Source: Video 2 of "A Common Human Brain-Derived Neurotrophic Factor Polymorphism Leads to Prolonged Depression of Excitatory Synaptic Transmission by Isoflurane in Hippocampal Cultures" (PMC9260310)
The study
The authors image vesicle exocytosis in cultured rat and mouse hippocampal neurons to test how the growth factor BDNF and the anaesthetic isoflurane affect synaptic transmission.

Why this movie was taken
It shows the BDNF reporter in control conditions, without isoflurane. Rat hippocampal neurons (18 days in vitro) express BDNF-pHluorin (green), which is quenched inside acidic vesicles and unquenched when a vesicle fuses with the plasma membrane. mCherry is also expressed but not shown. Cells are perfused with Tyrode's buffer at 37°C and given electrical tetanic stimulation (16 bursts of 50 action potentials at 50 Hz, every 2.5 s). Single widefield fluorescence panel, 40x objective. The printed clock runs from 0.0 to 59.8 s; many frames are duplicates, about 0.2 s between distinct ones. The protocol has a 5 s baseline, but stimulus onset is not marked in the frames seen. No scale bar.

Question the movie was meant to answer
Does BDNF-pHluorin fluorescence change during the recording, and if so where, when and in what pattern?

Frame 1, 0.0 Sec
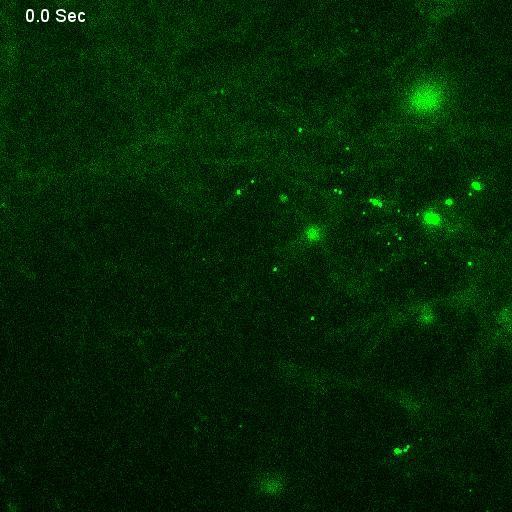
Hippocampal neurons package BDNF into dense-core vesicles, which they carry along axons and dendrites and release only when activity is strong enough. The acidic lumen of such a vesicle quenches BDNF-pHluorin. When calcium entry drives SNARE-mediated fusion, the fusion pore exposes the lumen to neutral buffer and the reporter brightens at that site. The signal then fades if BDNF diffuses away or the vesicle reseals and reacidifies, and persists if the cargo stays at the open site. In other work with hippocampal neurons, dense-core vesicles fuse less readily than synaptic vesicles: a single action potential triggers none, and fusion under 50 Hz bursts peaks only after several bursts (PMC6187028). The bursts here are meant to build up calcium repeatedly and reveal where and when these neurons release BDNF.

At clock 0.0, within the planned baseline, the neurons appear to keep most of their BDNF in quenched stores: neurites are only faint, diffuse strands, with a sparse set of bright puncta, some lined up as if along a process. Those puncta could be BDNF already exposed at the surface, compartments that are not fully acidic, or autofluorescent material, and a single frame cannot separate these. The large hazy spots are probably out-of-focus cells or debris, too big to be single vesicles. Fusion will have to be judged as new or brightening puncta against this pattern.

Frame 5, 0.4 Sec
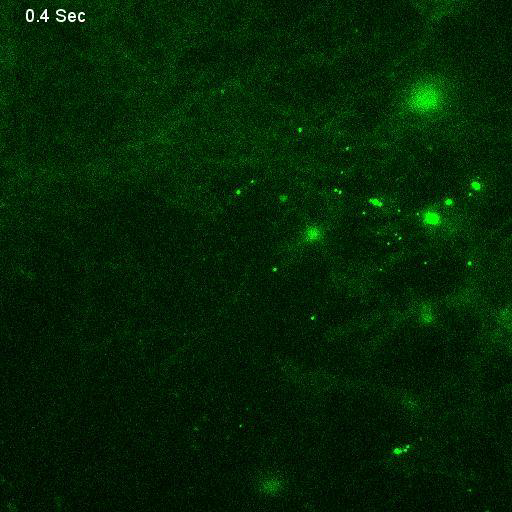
The neurons show no detectable BDNF release over these 0.4 s: every bright punctum at the start is still in place, none has clearly brightened, and no new one holds its signal above the flicker of the faintest spots. That fits cells still inside the planned 5 s baseline, where without bursts of spikes calcium probably stays too low to drive dense-core vesicle fusion, and BDNF-pHluorin stays quenched in acidic lumens.

The steadiness says only a little about the puncta already visible. None travels or fades, but signal from a fused vesicle can decay over seconds or persist while cargo stays at the surface (PMC4341531), so 0.4 s is too short to rule out recent fusion. Stable surface-held BDNF, poorly acidified compartments or autofluorescence all remain possible. Transport is not ruled out, because a vesicle moving at the roughly 1 µm/s known from other work would shift very little in this time, and quenched vesicles would be hard to see at all.

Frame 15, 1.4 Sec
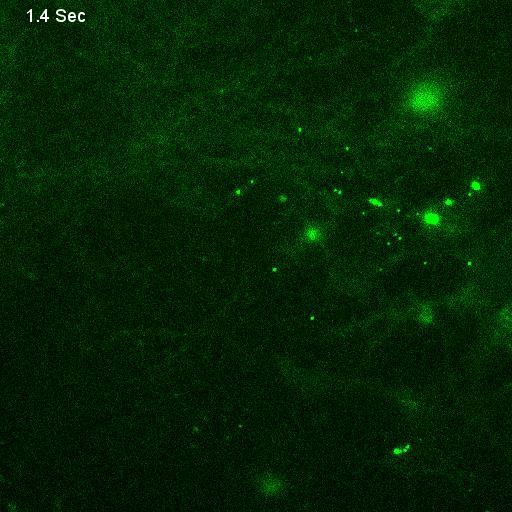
The neurons still release no detectable BDNF through 1.4 s. The same puncta stay lit in the same places, and no new or brightening site outlasts the frame-to-frame flicker, so there is no sign of spontaneous dense-core vesicle fusion so far. This fits the planned baseline, with the vesicle proton pump probably holding lumens acidic and calcium too low to trigger fusion.

The longer interval says more about the visible puncta. A vesicle moving at about 1 µm/s would by now have shifted by roughly a micrometre, probably enough to notice at this magnification, yet none moves. The lit puncta are therefore probably anchored or paused compartments, or BDNF held at the surface, while quenched vesicles could still be moving unseen. Their steady signal makes recent fusion with quick cargo loss a little less likely, although reacidification in other work takes seconds.

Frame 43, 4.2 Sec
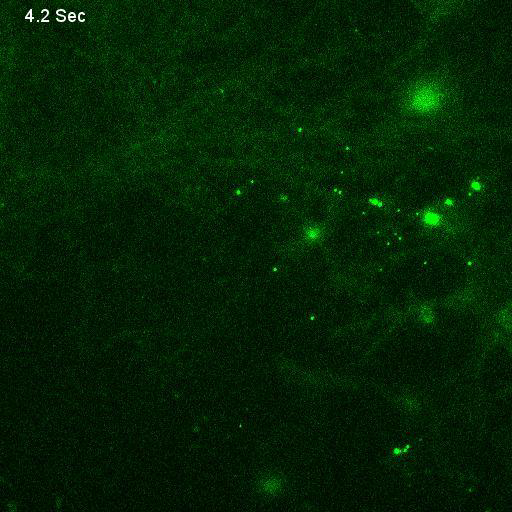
The neurons remain at rest with respect to detectable BDNF release through 4.2 s. The same puncta stay lit in the same positions, and no new or brightening site lasts beyond the flicker, so spontaneous dense-core vesicle fusion is absent or too rare or dim to see here. The diffuse neurite signal does not rise either and looks, if anything, slightly fainter, which may be mild bleaching and gives no sign of broad reporter unquenching.

A vesicle carried at about 1 µm/s would have moved nearly 3 µm since 1.4 s, so these lit compartments are more firmly read as stationary. Their lack of obvious fading over about 4 s makes recent fusion followed by quick reacidification or BDNF loss less likely, though BDNF held at an open site could still look this way. If stimulation begins near the planned 5 s, this is a stable resting pattern for judging calcium-driven release.

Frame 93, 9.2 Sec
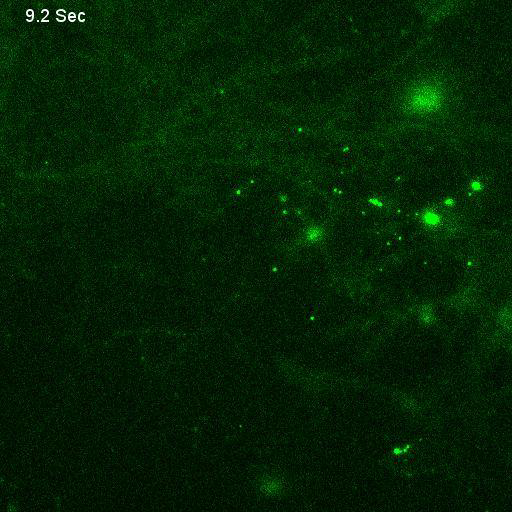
The neurons begin to release BDNF with the first burst. The printed dot marks the stimulus, lit for 1 s from 5.0 s and again from 7.5 s. About ten small sites brighten suddenly in place between 5.2 and 6.1 s, where the baseline gave none. Most are dim and scattered: two over the neurites away from the bright cluster, one isolated site that dims over about 3 s, and faint ones beside the hazy central spot. A further site at the field's edge lights at 6.8 s, just after the burst, and is half gone within a second.

The second burst adds about a dozen, some brighter. By 8.0 s a site near the hazy central spot that was faint after the first burst jumps to a strong punctum, another lights far from the cluster, and an older punctum gains a bright neighbour; a second site near the hazy spot follows at 8.4 s.

Sudden brightening in place, locked to the bursts, fits calcium-triggered dense-core vesicle fusion and BDNF-pHluorin unquenching. The stronger second response fits calcium building up over bursts, and the site that lights twice suggests either a second vesicle or a pore that widens. Most older puncta and the diffuse neurite signal do not rise, so release is sparse and local.

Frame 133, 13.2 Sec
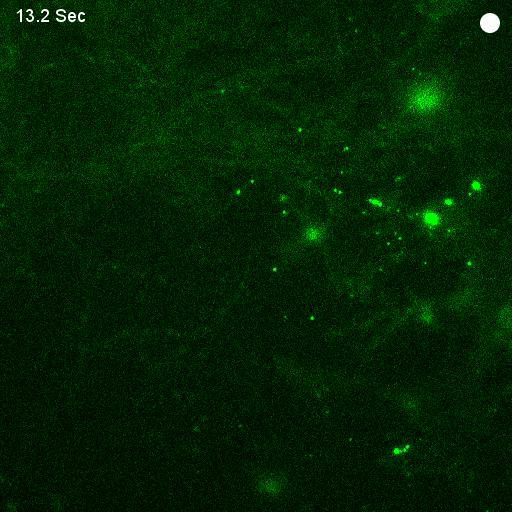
The neurons answer the third burst with their strongest release so far: about 17 sites brighten suddenly between 10.0 and 11.1 s, against 10 and 12 for the first two bursts. Between the elongated cluster and the brightest spot, three neighbouring puncta light one after another at 10.3, 10.5 and 10.7 s, each in place, so they are probably separate vesicles fusing along one neurite rather than one moving compartment. Another lights at 10.5 s beside an isolated older punctum. A close pair near the upper hazy spot lights in two steps, one member as the burst ends at 11.0 s and the other in the gap at 11.8 s. Further sites join during the fourth burst, including one next to the brightest spot at 13.1 s.

More and larger responses by the third burst fit calcium building up, or vesicles being primed, across bursts. Fusions in the gaps are fewer, as expected if residual calcium only occasionally triggers the remaining vesicles.

Most signals are short-lived: a bright site in the row halves in about 1.3 s, and the faint one near the hazy central spot also fades. Cargo loss or reacidification could each explain this. Most older puncta and the diffuse neurite signal stay steady, so release remains local.

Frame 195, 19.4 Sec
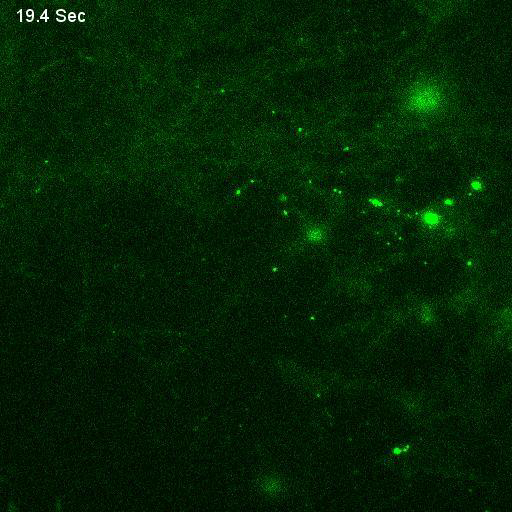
The neurons keep releasing BDNF through the fifth burst and respond strongly again to the sixth. In the gap before the fifth, at 14.6 s, a bright site lights along an upper neurite and dims over several seconds; about eight weaker sites follow during the burst. In the sixth, about 13 light between 17.4 and 18.5 s at widely separated places: a pair on the far side of the field, two along the upper neurites, others far from the cluster, and places in the row beside the brightest spot that had already lit earlier.

This grouping fits shared, burst-driven calcium entry bringing several primed dense-core vesicles to fusion together. Repeated lighting at the same places suggests preferred release sites with more than one vesicle, or vesicles that reopen.

Below the upper hazy spot, one new punctum fades within a second while its neighbour loses about half its signal but stays dimly lit, probably through cargo loss or pore closure with reacidification. The spot beside the brightest punctum spreads into a diffuse patch by 14.2 s, perhaps dispersing BDNF.

Along an upper neurite, one small lit compartment travels steadily from about 13.5 s, which shows that a bead appearing there can be transport rather than fusion. The older puncta remain largely steady.

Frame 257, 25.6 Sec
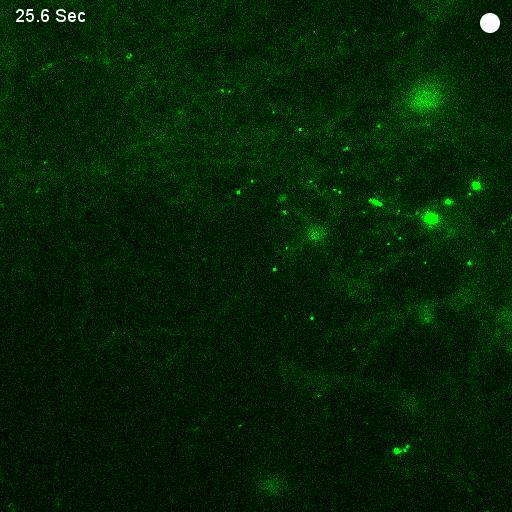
The neurons continue to release BDNF with each of the seventh, eighth and ninth bursts, about seven to nine sudden sites per burst and few in between. In the seventh, at 20.3–20.4 s, one site lights at the field's edge and dims over about 4 s, and another below the upper hazy spot halves in 2 s. In the eighth, a punctum below the hazy central spot lights at 23.2 s and keeps nearly all of its signal to 25.6 s, as if BDNF stays at the open site. In the ninth, at 25.4 s, the site below the large upper hazy spot that flashed and half faded during the sixth burst lights again, more brightly.

Together these show two fates: brief signals, probably cargo dispersal or resealing and reacidification, and held ones, probably retained cargo. Relighting at one place suggests a second vesicle or a reopened pore.

Some changes on the upper neurites are transport. The compartment that has been travelling along one of them reaches an older, stationary punctum at about 23 s and lies on its far side by 25 s, so the apparent new neighbour there is not a fusion.

The row beside the brightest spot weakens. Most older puncta stay steady, arguing against a field-wide focus change, and the diffuse neurite signal shows no broad rise.

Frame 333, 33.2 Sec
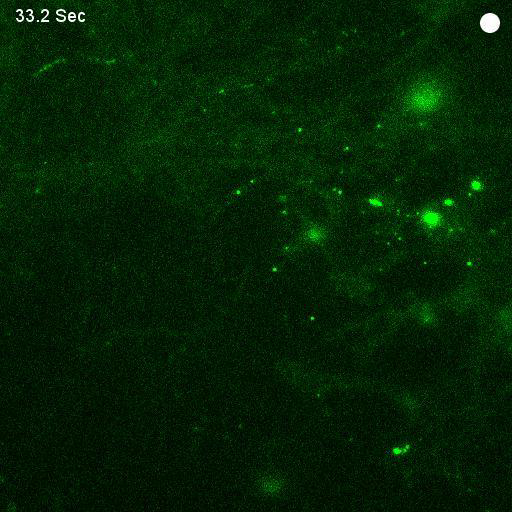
The neurons still fuse dense-core vesicles in step with the tenth and eleventh bursts, about ten and eight sudden sites, but the twelfth brings only a few by 33.2 s. During the eleventh, at 30.2–30.6 s, two puncta light next to the brightest spot, one in the row beside it, and one on the far side of the field where a vesicle had fused earlier. The site below the large upper hazy spot stays bright from 25.4 s, supporting an opening with retained cargo.

The most conspicuous change, along the thin upper neurites, is mainly transport of lit compartments. On one neurite, compartments arrive from its far end at about 27 and 31 s and run through a short row of existing beads, so the beads merge into a nearly continuous bright stretch. The bright upper punctum seen at 25.6 s does not fade but travels along the same neurite in the opposite direction. On the second neurite, the short row is the travelling compartment, which has now left the stationary punctum it passed. Movement both ways fits kinesin- and dynein-driven carriage of compartments that are not fully acidic, perhaps endosomes carrying recaptured reporter or poorly acidified vesicles.

Older puncta stay mostly steady, so release and signal loss continue together without a field-wide rise.

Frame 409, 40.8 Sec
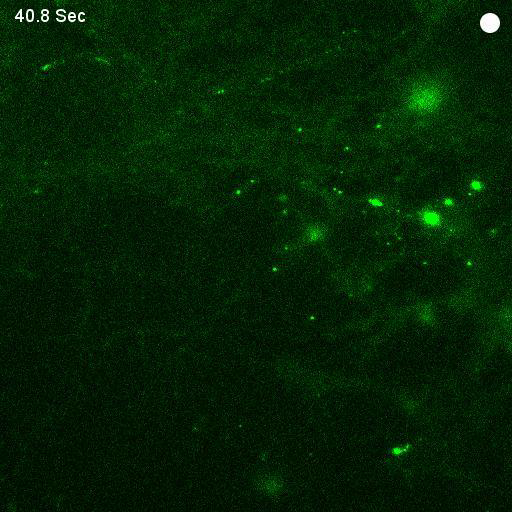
The neurons' response to stimulation is waning: bursts thirteen to fifteen bring only about two to four sudden new sites each, against about 8 to 17 in most earlier bursts. During the thirteenth, at about 35.6 s, the long-lit site below the large upper hazy spot brightens further and a small punctum lights beside it, gone by 37.0 s. During the fourteenth, at 38.4 s, the site below the hazy central spot, which had dimmed, regains its signal. Such reuse fits a second vesicle fusing at a preferred site or one reopening. The decline could reflect fewer primed vesicles, less calcium entry or fewer spikes reaching each site, and nothing here reports which. Bleaching is too slight to explain it.

Along the upper neurites, the continuous bright stretch shrinks to a compact spot because lit compartments that had crowded there move on, while one stays. Another compartment pauses farther along until about 36–37 s, then advances in a jump and stops again. On the neighbouring neurite the longer, faint row is several beads being carried along, including the compartment followed since about 13.5 s. Transport, rather than clearing of spread reporter, therefore explains most of the change there.

The row beside the brightest spot fades, probably as cargo leaves or lumens reacidify faster than new vesicles fuse. Older puncta persist, and diffuse neurite signal does not rise.

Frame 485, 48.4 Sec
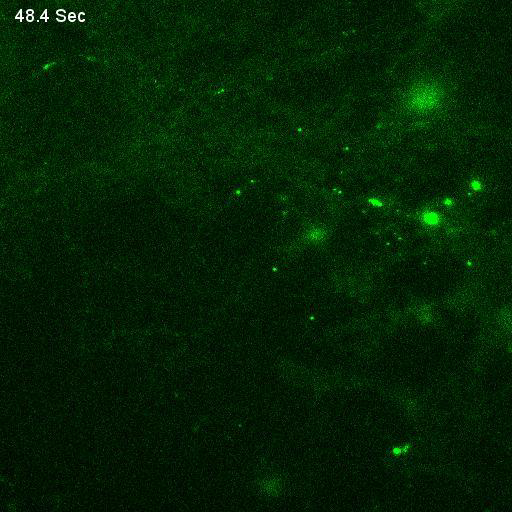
The neurons reach the end of their stimulation with release nearly exhausted. The stimulus dot is lit for the last time from 42.5 to 43.5 s, the sixteenth burst, and stays off when further bursts would have fallen, so the train ends as planned. The last burst brings at most one or two weak new sites. The clearest event falls in the gap before it: at 42.0 s a small punctum lights in place beside an older one and decays gradually, to about half by 45 s, which fits a dense-core vesicle opening and then losing cargo or reacidifying.

The site below the large upper hazy spot, relit at 25.4 s, has lost about a third of its 40 s signal by 48.4 s but is still lit, suggesting slow loss of BDNF held at an open pore, or slow reacidification. The punctum below the hazy central spot disappears over about 42–45 s. With calcium entry stopped, few new fusions replace these losses.

On the upper neurites, lit compartments keep travelling after the train has ended, so their movement does not need ongoing bursts. The bright compact spot holds its place until about 48 s, when part of it starts to move off. The brightest older puncta persist, so they probably do not depend on stimulation.

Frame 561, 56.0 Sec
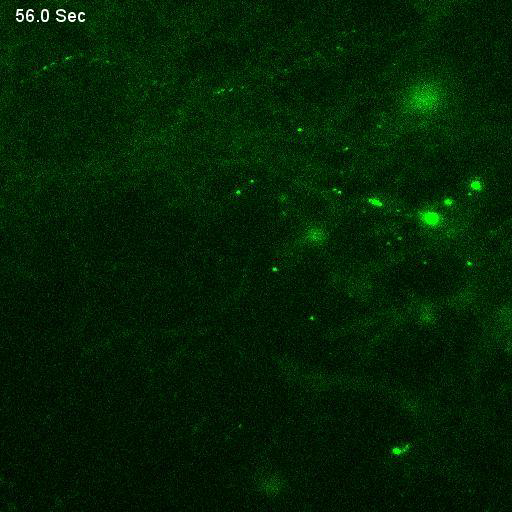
After the train, the neurons show almost no new BDNF release, and the upper neurites change mainly because lit compartments travel along them. At about 48 s the compact bright spot on one neurite splits: one part stays, and the other moves steadily away, reaching the middle of the row by 56.0 s. From the opposite direction, the short neighbouring patch travels toward it, and the two meet at about 56 s. Smaller beads move in from the neurite's far end, so the spot becomes a long beaded row. The compact spot dims because it has given up one of its compartments. A second neurite gains beads beside its stationary punctum, and the faint row on a third likewise includes beads in motion.

Two-way movement in one thin neurite fits microtubule transport by kinesin and dynein. The lit cargo could be endosomes with recaptured BDNF-pHluorin, vesicles that have not reacidified, or poorly acidified carriers; nothing here separates these. Late fusion driven by residual calcium is not needed to explain the row, since only a few weak sudden brightenings occur anywhere in this period.

Near the brightest spot, the small puncta below it weaken, as cargo loss or reacidification would predict. The large older puncta stay put, so their signal probably reflects stable compartments or autofluorescence, and the diffuse neurite signal shows no broad rise.

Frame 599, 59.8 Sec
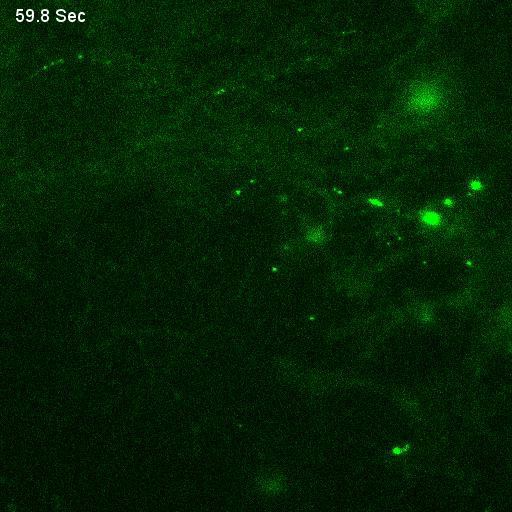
The neurons end the recording about 16 s after the train with no new BDNF release site, while lit compartments go on moving through the upper neurites. In the longest beaded neurite, the two compartments travelling in opposite directions have passed each other: the one that left the compact spot reaches a position farther along and brightens there by about 58.5–59.2 s, where a faint stationary bead already lay, while the other continues toward the compact spot. Beads trading brightness is therefore transport, perhaps with a halt at a stable site, rather than added release. On the second neurite, beads beside the stationary punctum also move off, leaving it as one compact spot.

The large older puncta and the diffuse neurite signal stay steady, and a few small puncta below the brightest spot remain faintly lit. The site below the upper hazy spot is still dimly lit, more than 30 s after it was relit. Overall, BDNF-pHluorin showed sparse, local brightening that began during the first burst, was locked to bursts, was largest around the third and sixth, and faded away over the last five, with no field-wide rise. Most signals halved within about 2 s, and some outlasted stimulation.

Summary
Hippocampal neurons hold BDNF in acidic dense-core vesicles, where BDNF-pHluorin is quenched, and strong firing lets calcium drive fusion, exposing the cargo to neutral buffer. From 0 to 5 s, in the baseline, the neurons showed no sudden brightening, only faint neurites and stationary bright puncta. The stimulus dot then marked sixteen 1 s bursts from 5.0 to 43.5 s. About ten dim, scattered sites lit during the first burst, about 17 during the third and 13 during the sixth. Responses stayed at about seven to ten per burst through the eleventh, then fell to four or fewer in each of the last five. After the train almost none appeared. Most sites dimmed to half within about 2 s, probably through cargo loss or reacidification, but some stayed lit for more than 10 s and several lit repeatedly. Separately, lit compartments travelled in both directions along the upper neurites, making stretches and rows of beads that changed during and after the train. The brightest older puncta persisted throughout.

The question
Yes, BDNF-pHluorin fluorescence changes, as sparse, sudden brightening at small puncta in place, with no field-wide rise. It begins during the first burst, by about 5.2 s. Of roughly 160 sudden events between 5 and 45 s, about four in five begin during a burst or within 0.1 s of its end, a rate about five times that in the gaps, so release is timed by stimulation, strongest early and fading late. Comparing 4.2, 10.8 and 18.7 s shows new scattered sites. The beaded upper neurites at 33 and 56 s mainly show transport instead. The movie answers where, when and in what pattern well for sudden events. It does not prove that each is a fusion, because there is no acid quench, ammonium pulse or calcium signal in the recording, and counts depend on how bright an event must be to be scored. The isoflurane effect is not shown here.

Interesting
First, release wanes while stimulation continues, from about 8–17 sites per burst in most of the first eleven to four or fewer in the last five. Depletion of primed vesicles, reduced calcium entry or spike failure could each explain this, and bleaching is too slight. I am confident of the decline in this field, but not its cause. Calcium imaging, a second train after rest and an ammonium pulse to measure the remaining store would separate these.

Second, site lifetimes vary widely: some signals halve within a second, while the site below the large upper hazy spot flashed in the sixth burst, was relit at 25.4 s and was still dimly lit at the end. In other work, persistent signal marks cargo that stays at the surface or behind an open pore (PMC4341531). Confidence in the difference is high. Brief acid pulses and blocking the vesicle proton pump would separate reacidification from cargo loss.

Third, lit compartments move both ways along the upper neurites, one apparently covering over a third of the field's width in about 40 s, and two meeting at about 56 s. They could be endosomes with recaptured reporter or poorly acidified vesicles. I am confident of the movement, but not the identity. Acid pulses would quench surface reporter but spare a sealed compartment, and an endosome marker would test recapture. Counts of release that ignore this traffic would include false events.

